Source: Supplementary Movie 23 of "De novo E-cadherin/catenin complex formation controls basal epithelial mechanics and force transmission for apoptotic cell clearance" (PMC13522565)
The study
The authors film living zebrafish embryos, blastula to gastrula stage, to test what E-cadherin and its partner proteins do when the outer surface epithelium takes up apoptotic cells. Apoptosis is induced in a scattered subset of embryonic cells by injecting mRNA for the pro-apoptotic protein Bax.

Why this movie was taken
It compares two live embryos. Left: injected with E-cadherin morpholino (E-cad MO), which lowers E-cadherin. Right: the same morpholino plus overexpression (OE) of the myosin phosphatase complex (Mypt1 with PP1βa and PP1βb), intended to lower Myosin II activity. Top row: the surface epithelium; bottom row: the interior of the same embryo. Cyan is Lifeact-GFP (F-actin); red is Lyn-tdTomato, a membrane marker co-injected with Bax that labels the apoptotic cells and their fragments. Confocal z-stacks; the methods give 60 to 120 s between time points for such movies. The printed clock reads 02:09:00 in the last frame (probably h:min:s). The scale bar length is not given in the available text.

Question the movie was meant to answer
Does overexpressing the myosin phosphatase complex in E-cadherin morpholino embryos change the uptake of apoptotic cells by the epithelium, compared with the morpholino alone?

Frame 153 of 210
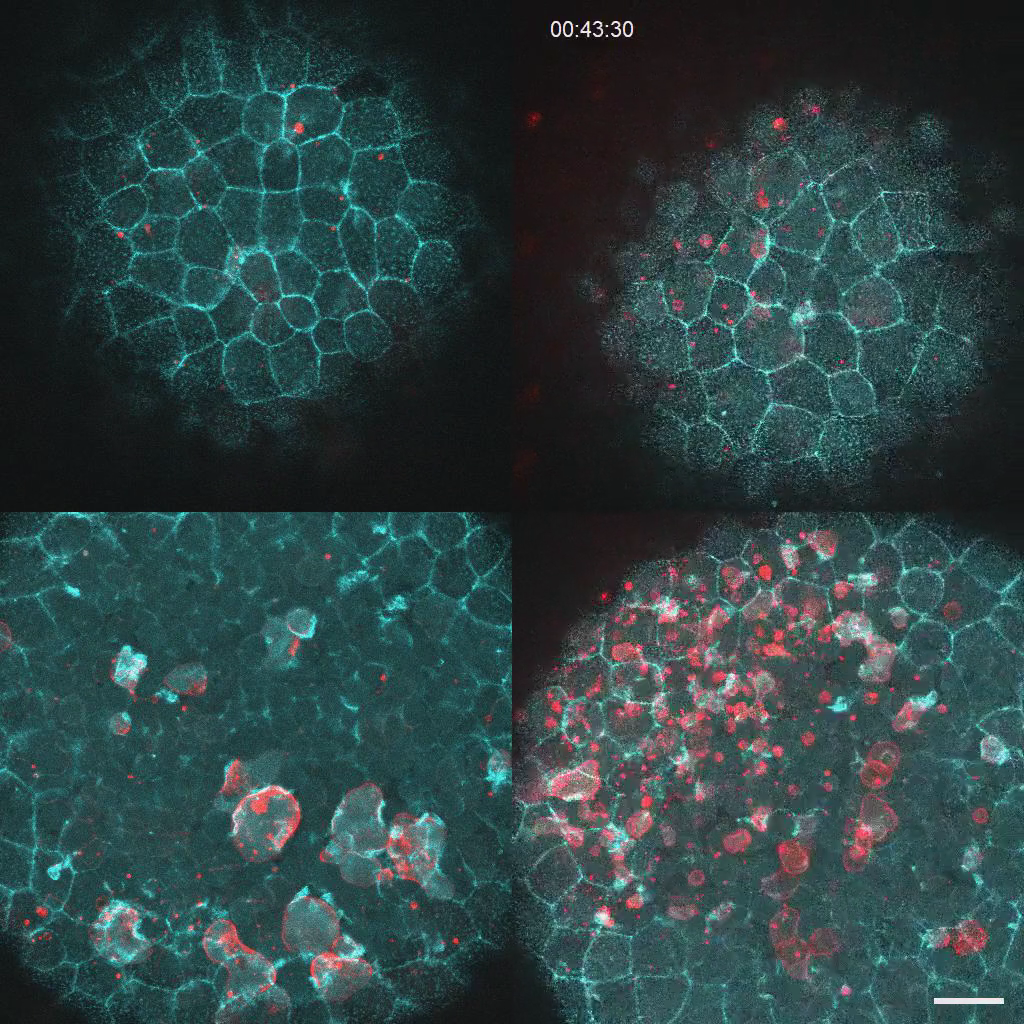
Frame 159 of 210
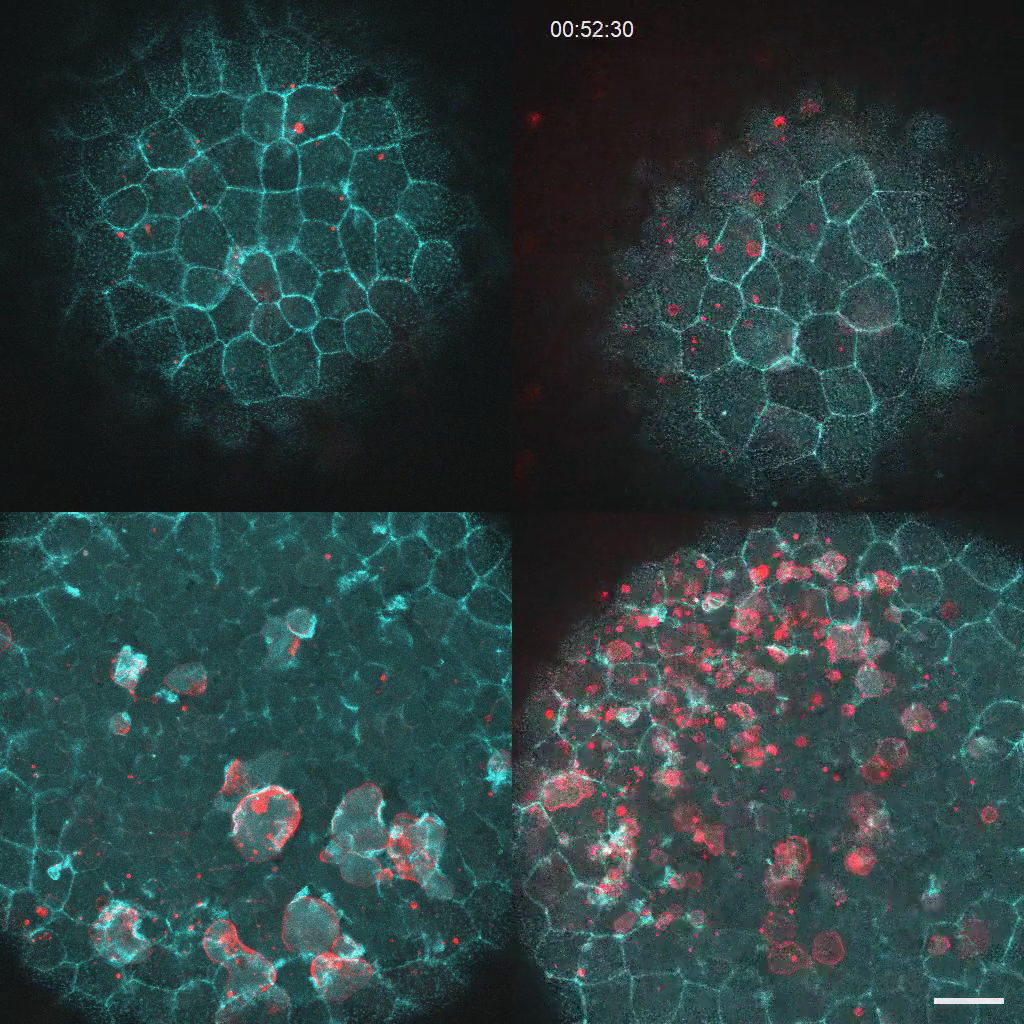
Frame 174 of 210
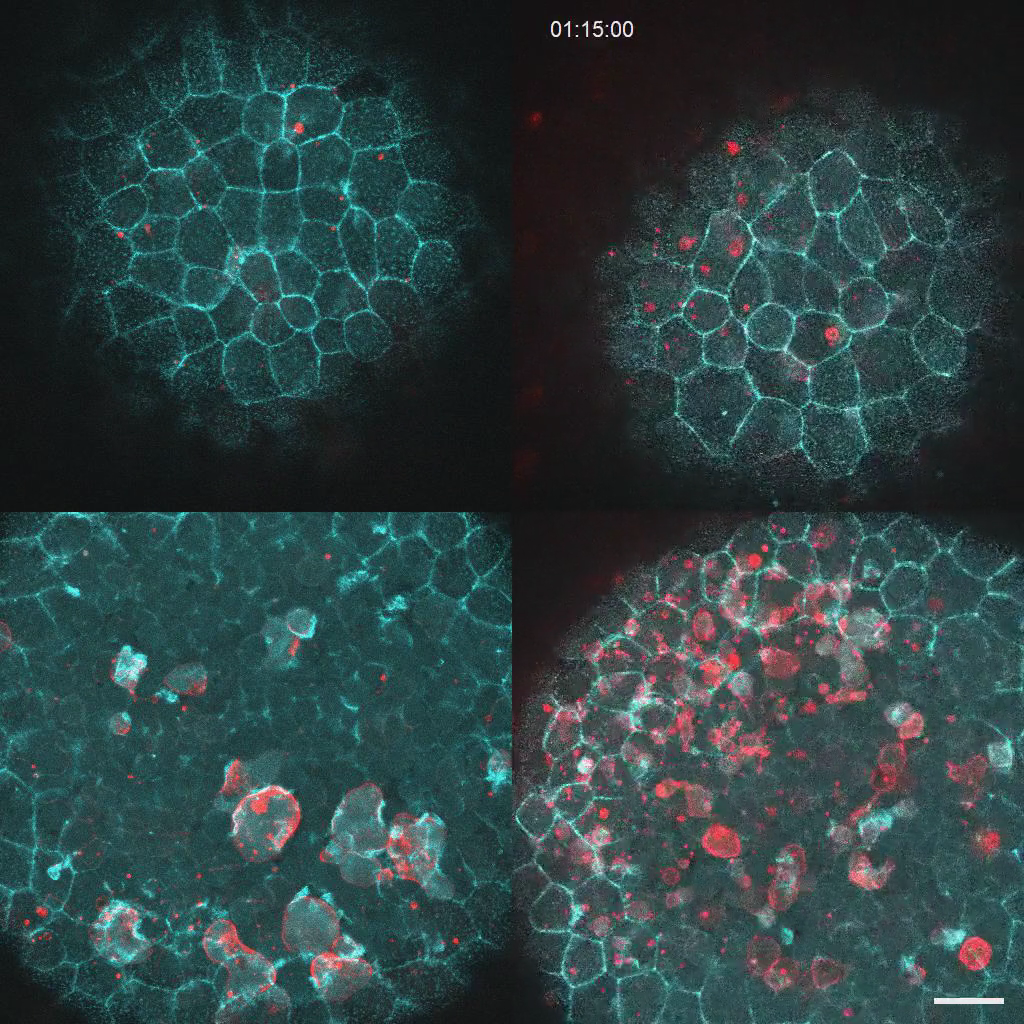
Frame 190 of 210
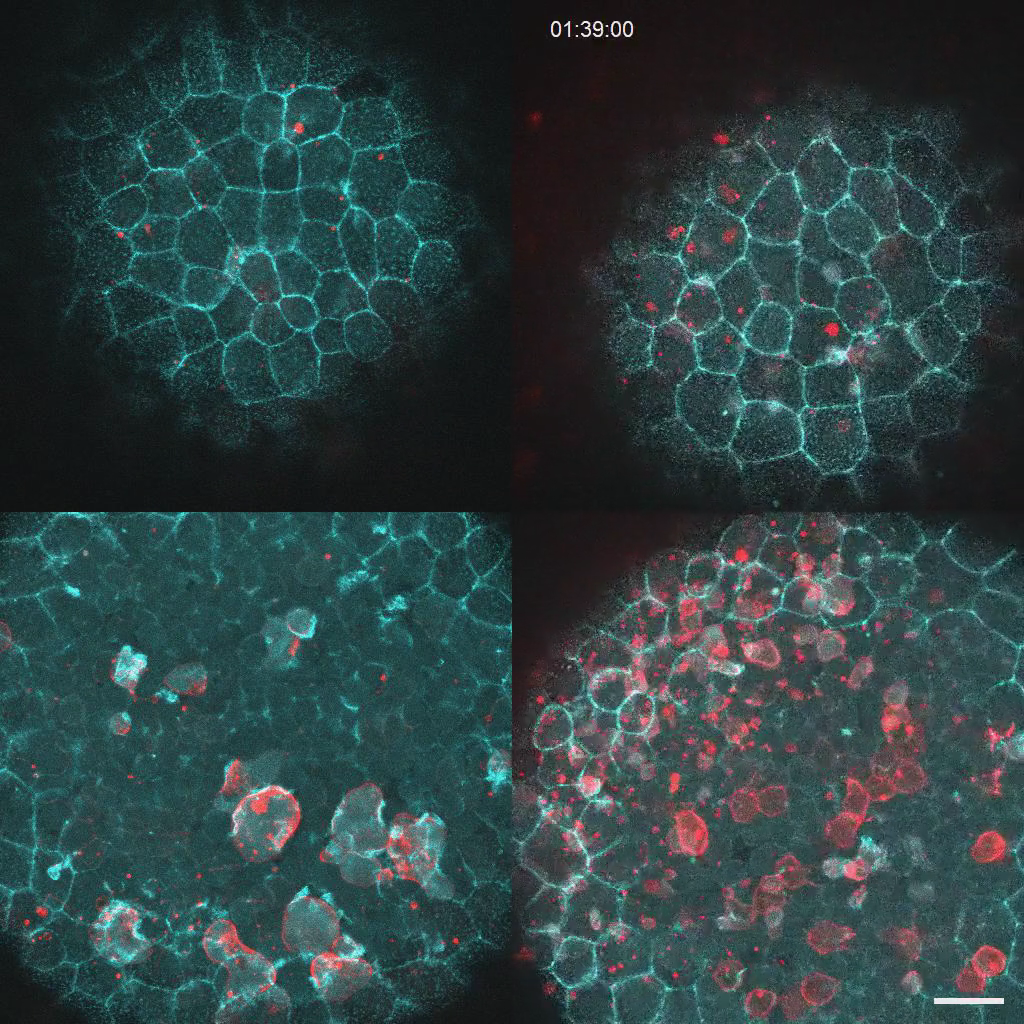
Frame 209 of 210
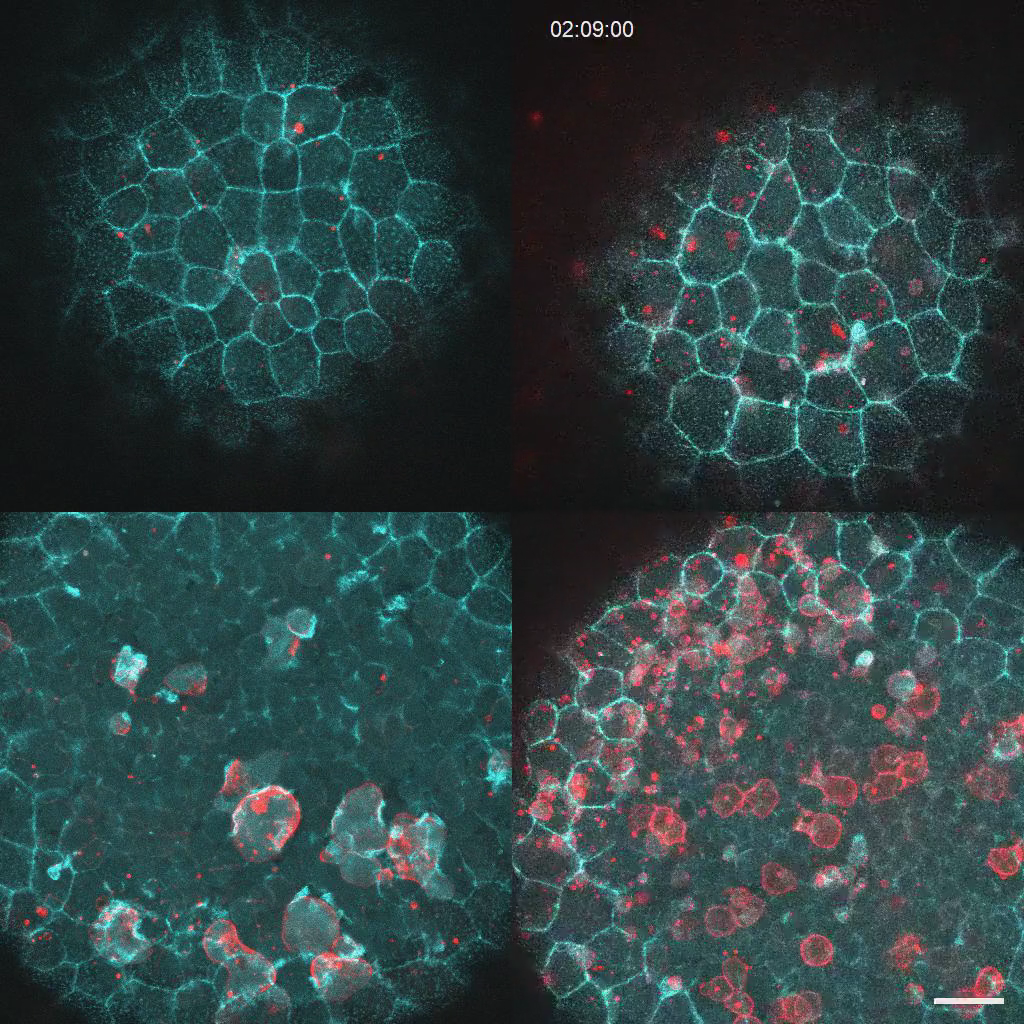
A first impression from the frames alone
Junctional actin flares and new uptake candidates recur in one neighbourhood that is not over the densest debris. Seen: bright Lifeact patches recur among a few neighbouring central cells (about 0:37-0:52, 1:03, 1:22, 1:39 and from 1:55 to the end), and several uptake candidates appear in the same area. Debris is densest toward the opposite margin, where most older bodies already sit. Below the active area the interior mainly shows large whole Lyn-positive cells and scattered small bodies. Inference: activity may not simply follow target density. Cells already carrying cargo could be saturated or refractory, the active cells could be primed, or pressure from large clone cells could drive contraction there. The debris-dense margin curves out of this plane, so flares there could be missed.

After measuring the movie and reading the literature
Actin flares avoid the debris-rich side
In one zebrafish embryo, only 7 of 37 bright actin patches in the surface layer lay on the side richest in dead-cell debris, and 28 of 37 lay directly over actin-bright structures just beneath, which fits ordinary contact with nearby bodies but does not prove it.

What could not be tested comes first. The file holds two planes, not the z-stack, so the curved debris-side epithelium cannot be unwrapped, cup starts per cell were not related to cargo, and the side bias was tested in none of five other movies. This is one embryo.

The observation holds. The surface epithelium of the phosphatase embryo shows recurring actin patches that are not where debris is densest. Of 37 linked flares, 7 lie in the debris-side half, which holds half the accessible area; within 52 um of the disc centre it is 3 of 21. The bias survives stricter thresholds. Flares in one zone are not independent, so the p values are too small. Activity climbs late: 85 of 99 detections fall in frames 175-209, across several sites.

The premise that little but whole cells and scattered bodies lies below is incomplete. From about frame 157 an actin-bright, Lyn-positive cluster sits under the zone. For 28 of 37 flares, interior Lifeact within 7 um is in the top tenth of accessible pixels, far above a rotation null; the link is gone at 29 um. Targets also arrive: on the active side interior red rises from 6.3 to 11.8 and red bodies in the epithelial plane from 3.5 to 19.6 per frame, while the debris side stays flat. I read this as local contact, as the paper describes for single cells, at about 0.55.

Results against that reading: the target marker is in the top tenth under only 6 of 37 flares and below the median under 16; its enrichment is not significant (p=0.10); and red gain after flares equals chance (27% v 25%). Since every cell carries Lifeact, the Lifeact match could be one structure seen in two planes. Two strips show a red ring where a flare was; that is example, not rate.

Geometry stays a serious rival. Flare density more than halves in the outer ring, and in the interior plane the debris side has the higher density of actin patches in every period, although many are dying cells and patches with little red are not denser there. Saturation resembles the 'phagocytic satiety' measured in fly macrophages, but flares do not avoid local cargo (rank 0.55).

The paper's figure for this experiment shows the patches in a still and plots whole-embryo clearance only. The uneven placement is seen; its cause is untested.

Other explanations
1. Optical-plane geometry or tilt: about 0.20. For: flare density is 6.2 and 5.9 per 10,000 px in the inner rings and 2.4 in the outer ring; in the interior plane, counting all actin patches, the debris side (35% of field) has 6.9 v 5.2 per frame in frames 125-148, 3.3 v 4.9 and 2.6 v 3.2 later, so a higher density per area in every period. This is close to the stated refuting result, but many of these patches are dying cells. Against: patches with little red are not denser there (1.6 v 3.4, 1.3 v 2.7, 0.9 v 2.6), and the epithelial bias persists inside 90 px. 2. Saturated or refractory loaded cells: about 0.12. For: 7 of 37 flares on the loaded side, and bodies in plane stay flat there (25.5 to 25.0). Against: flares do not avoid epithelial red at 29 um (rank 0.55), and the loaded control epithelium in Movie 19 gains cargo by eye. No per-cell load measured. 3. Pressure from large clone cells: about 0.03; large Lyn cells lie below some flares, but local red is not enriched. 4. Primed cells: about 0.02; several sites take part, nothing tests it. About 0.08 undecided.

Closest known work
PMC13522565 (source, opened): same tissue; actin remodelling starts on target contact; no spatial analysis within the epithelium found. PMC7612538 (opened): fly macrophages vary in corpse burden and heavily loaded ones engulf wound debris poorly ('phagocytic satiety'), though recruitment does not depend on burden; same idea as the saturation rival, other cell type, measured per cell. PMC5380344 (opened): RhoA/Rac1 balance sets phagocyte appetite and ROCK inhibition speeds engulfment, in culture. PMC5712531 (search abstract only): control of engulfment capacity in fly ovary epithelium is unknown. The authors' earlier paper on cooperative epithelial clearance did not come up and was not read. What is left as new: an uneven placement of actin flares in one embryo, without a tested cause.

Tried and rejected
Red rise after flares as proof of uptake: 7 of 26 (27%) gain >10, random sites 25%. Regional debris as predictor: red at 29 um below flares at rank 0.40, no positive relation. Threshold dependence: bias kept at 1.5, 1.65 and 1.8. An early run counted text labels, so the masked counts of checks are used. Movie 19 detector comparison failed on memory and was not repeated. Engulfment of pieces from intact Lyn cells: a cyan ring sits inside a red cell outline in frames 204-206, but two planes cannot separate stacked from internal.

